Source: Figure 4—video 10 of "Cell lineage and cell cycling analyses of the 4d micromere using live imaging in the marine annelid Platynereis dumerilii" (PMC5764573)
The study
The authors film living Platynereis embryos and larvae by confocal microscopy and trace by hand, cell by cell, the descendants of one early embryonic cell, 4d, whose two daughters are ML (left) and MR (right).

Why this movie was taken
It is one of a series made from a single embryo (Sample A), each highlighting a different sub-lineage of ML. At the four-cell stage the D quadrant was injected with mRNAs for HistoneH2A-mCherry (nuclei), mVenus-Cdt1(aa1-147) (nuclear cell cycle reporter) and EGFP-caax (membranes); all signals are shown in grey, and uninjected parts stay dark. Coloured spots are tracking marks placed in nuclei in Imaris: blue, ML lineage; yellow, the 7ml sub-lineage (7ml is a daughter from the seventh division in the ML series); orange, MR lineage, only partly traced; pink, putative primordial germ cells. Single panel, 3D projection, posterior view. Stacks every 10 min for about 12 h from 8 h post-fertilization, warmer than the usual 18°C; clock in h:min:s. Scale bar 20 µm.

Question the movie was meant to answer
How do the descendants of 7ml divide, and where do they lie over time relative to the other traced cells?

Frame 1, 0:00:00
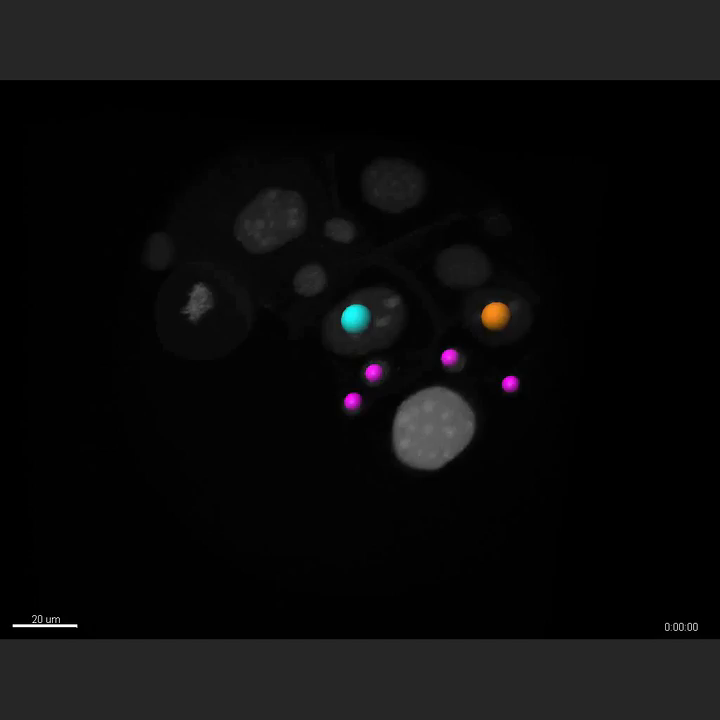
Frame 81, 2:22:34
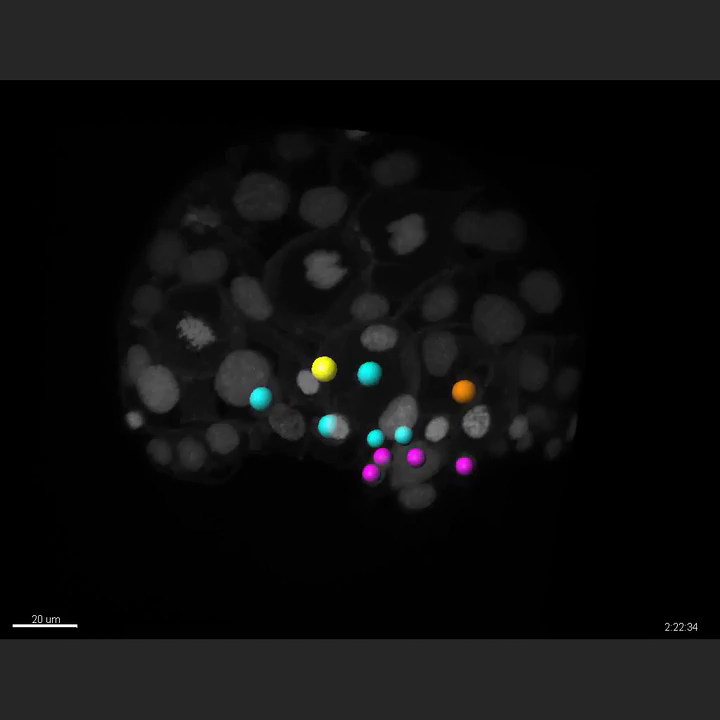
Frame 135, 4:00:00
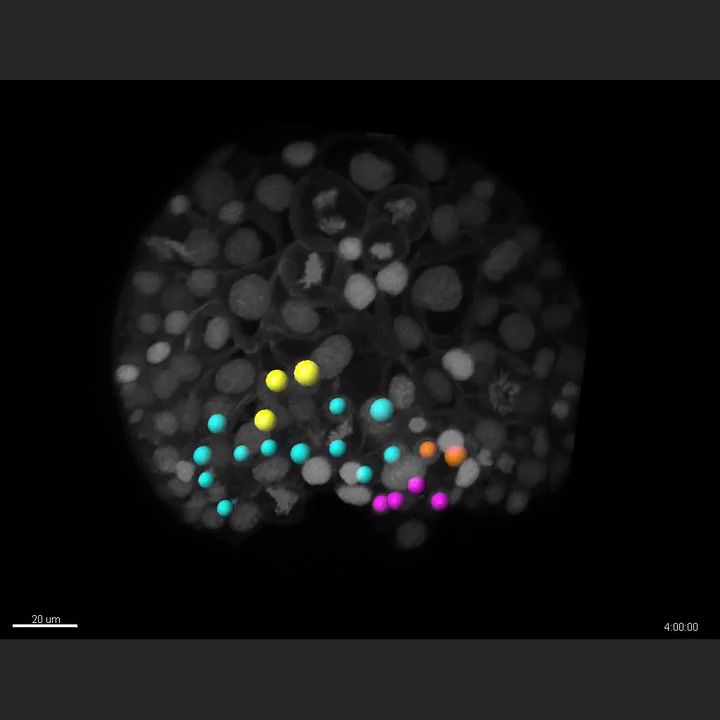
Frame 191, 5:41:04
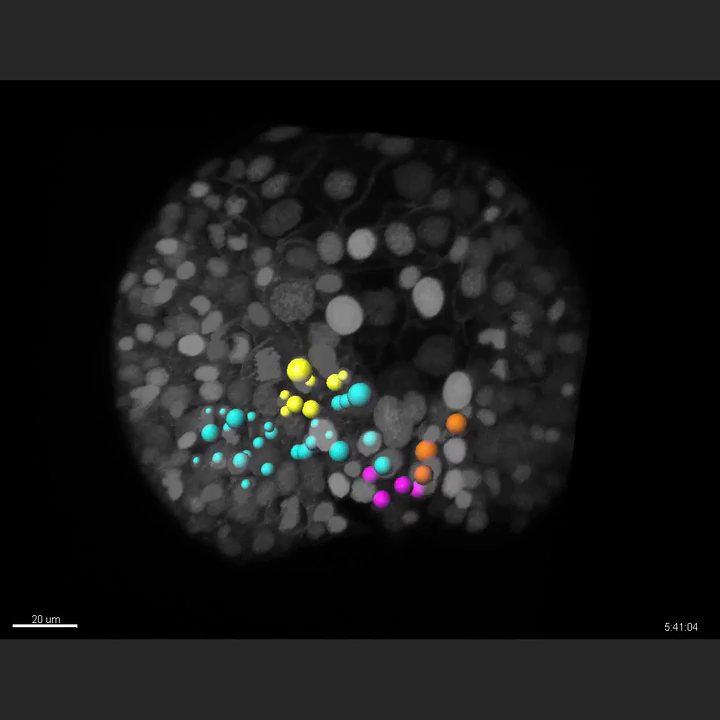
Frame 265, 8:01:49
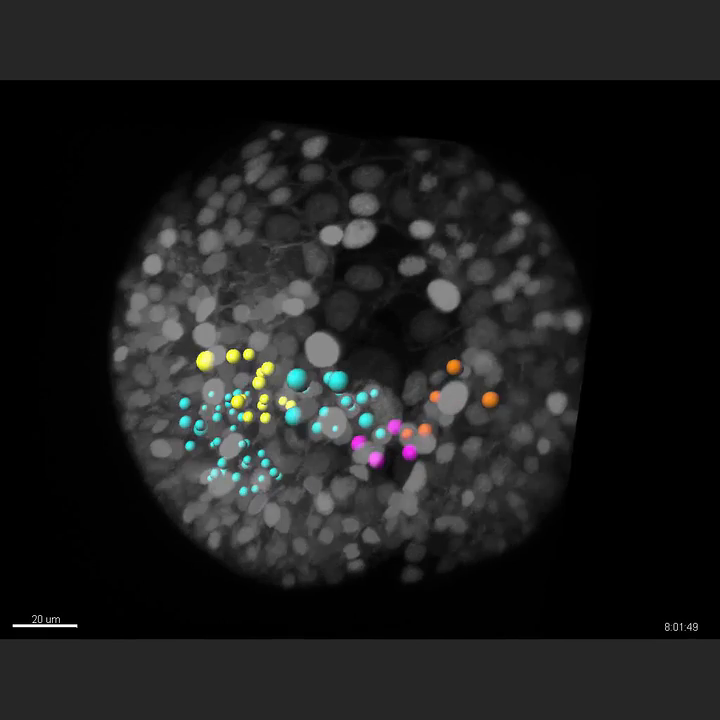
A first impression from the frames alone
7ml's clone first grows one cell at a time, as if 7ml repeats ML's budding. Seen: counts go 1, 2, 3, 4, 5 at about 3:05, 3:53, 4:22 and 4:50, so additions come one at a time at similar intervals, with one large cell kept throughout. Only afterwards does the count jump to eight by 5:41. Inference: linear growth with one persistent large cell suggests a short secondary stem-like phase, followed by a switch to division by the daughters. This would make the segment founder a miniature teloblast. Asynchronous ordinary divisions could give similar numbers by chance.

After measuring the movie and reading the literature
7ml's clone: one fast cell, slower-dividing sisters
The founder of one worm body segment first adds marked cells one at a time while keeping one large cell, but the published family tree of this one embryo shows that not all of the early divisions belong to one self-renewing cell, because its daughters already divide during the same period.

The founder cell 7ml makes the left mesoderm of the second larval segment. The first reader saw its clone grow one cell at a time with one large cell kept, and proposed that 7ml briefly acts like its mother, the teloblast ML.

What could not be shown comes first. The movie alone does not reveal which cell divides each time: at the third addition, spot size points to one sister and spot position to the other. The unmarked movie could not be aligned to check. No second embryo has a 7ml tree in the figures seen.

The growth itself is there. The clone has one cell to 3:05, two at 3:13, three at 3:53, four at 4:22, five at about 4:50 and eight after 5:30. The lateral movie agrees. One spot stays near 455-460 pixels while its daughters become about 250. Spots were hand-fitted just inside nuclei, so this is roughly nuclear size.

The paper prints the pedigree. Of its first six divisions, four lie on one continuing branch, at about 0, +4, +8 and +12 time points. Two belong to sisters, at +7 and +10, the times of the movie's third and fourth additions. The burst to eight fits three sister divisions at +14. So daughters were already dividing in the 'budding' phase: by best match, two of the four displayed additions come from the large cell, and three of the tree's first four. Either way not all four, which is the reader's own refutation condition.

The idea keeps some support. A fast branch exists; the authors coloured it, and its reporter peaks near time points 20, 24, 28 and 31. Similar branches occur in three of four segment clones in this tree, 6ml, 7ml and 8ml, but hardly in 5ml. In the 8ml movie one large cell persists and the count goes 1, 2, 3, 5. Strict one-at-a-time growth to five was seen only in 7ml.

One conflict remains. The fast branch's daughters expected at +8 and +12 have no yellow spot in either view, and displayed counts lag the tree by two or three until about frame 215, while both reach 11 near frame 221. Missing or gap-bridged spots would explain this, so part of the tidy rhythm may be a tracking effect.

The pedigree is already plotted, though the passages I read do not remark on the fast branch. Two searches found no separate report. The original Imaris file and the right-hand clone 7mr would decide it.

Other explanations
(1) All four early additions come from the large cell: for, 3 of the first 4 divisions in the tree are on one branch and one large spot persists; against, the tree's +7 and +10 divisions are on sisters, and the fifth spot, when measured at frame 175, lies about 45-53 px from two medium spots but about 90 px from the large one; about 15%. (2) Asynchronous ordinary divisions without a special cell: for, 2 of the first 6 divisions are by sisters and the chain shape is drawn by how a tree is laid out; against, one branch repeats at about 4-5 time points while several sisters wait 6-17 or do not divide again before the end; about 30%. (3) Tracking effect: displayed spots fall two to three short of the tree at about +12 to +18, so the neat one-at-a-time rhythm is probably partly due to missing, gap-bridged or later-edited spots; about 60% that this contributes. (4) Overlap in projection: unlikely, as two roughly perpendicular views agree at 147-159.

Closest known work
Nearest and only paper opened: PMC5764573 (the source). Same cells and same pedigree, plotted; what is left is only the remark that 6ml, 7ml and 8ml trees share a repeated fast branch. PMC3724503 (Crepidula 4d lineage) and PMC3348064 (Platynereis growth zone and germ cells) appeared in the searches and were not opened. The source says leech primary blast cells follow a stereotyped division programme; the leech papers themselves were not read, so novelty against them is untested. Two searches only.

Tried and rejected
Assigning each new spot to a mother by position was unreliable because the embryo shifts tens of pixels between stacks; the 141 to 147 event gave conflicting answers from size and position. Automatic highlight counting over-counted (3 for one spot at frame 97) and was dropped. Looking in the unmarked two-colour movie (Figure 3-video 1) for large-cell mitoses at +8 and +12 gave nothing usable because the views were not registered; this is not evidence either way. The strict four-bud reading was rejected on the tree.

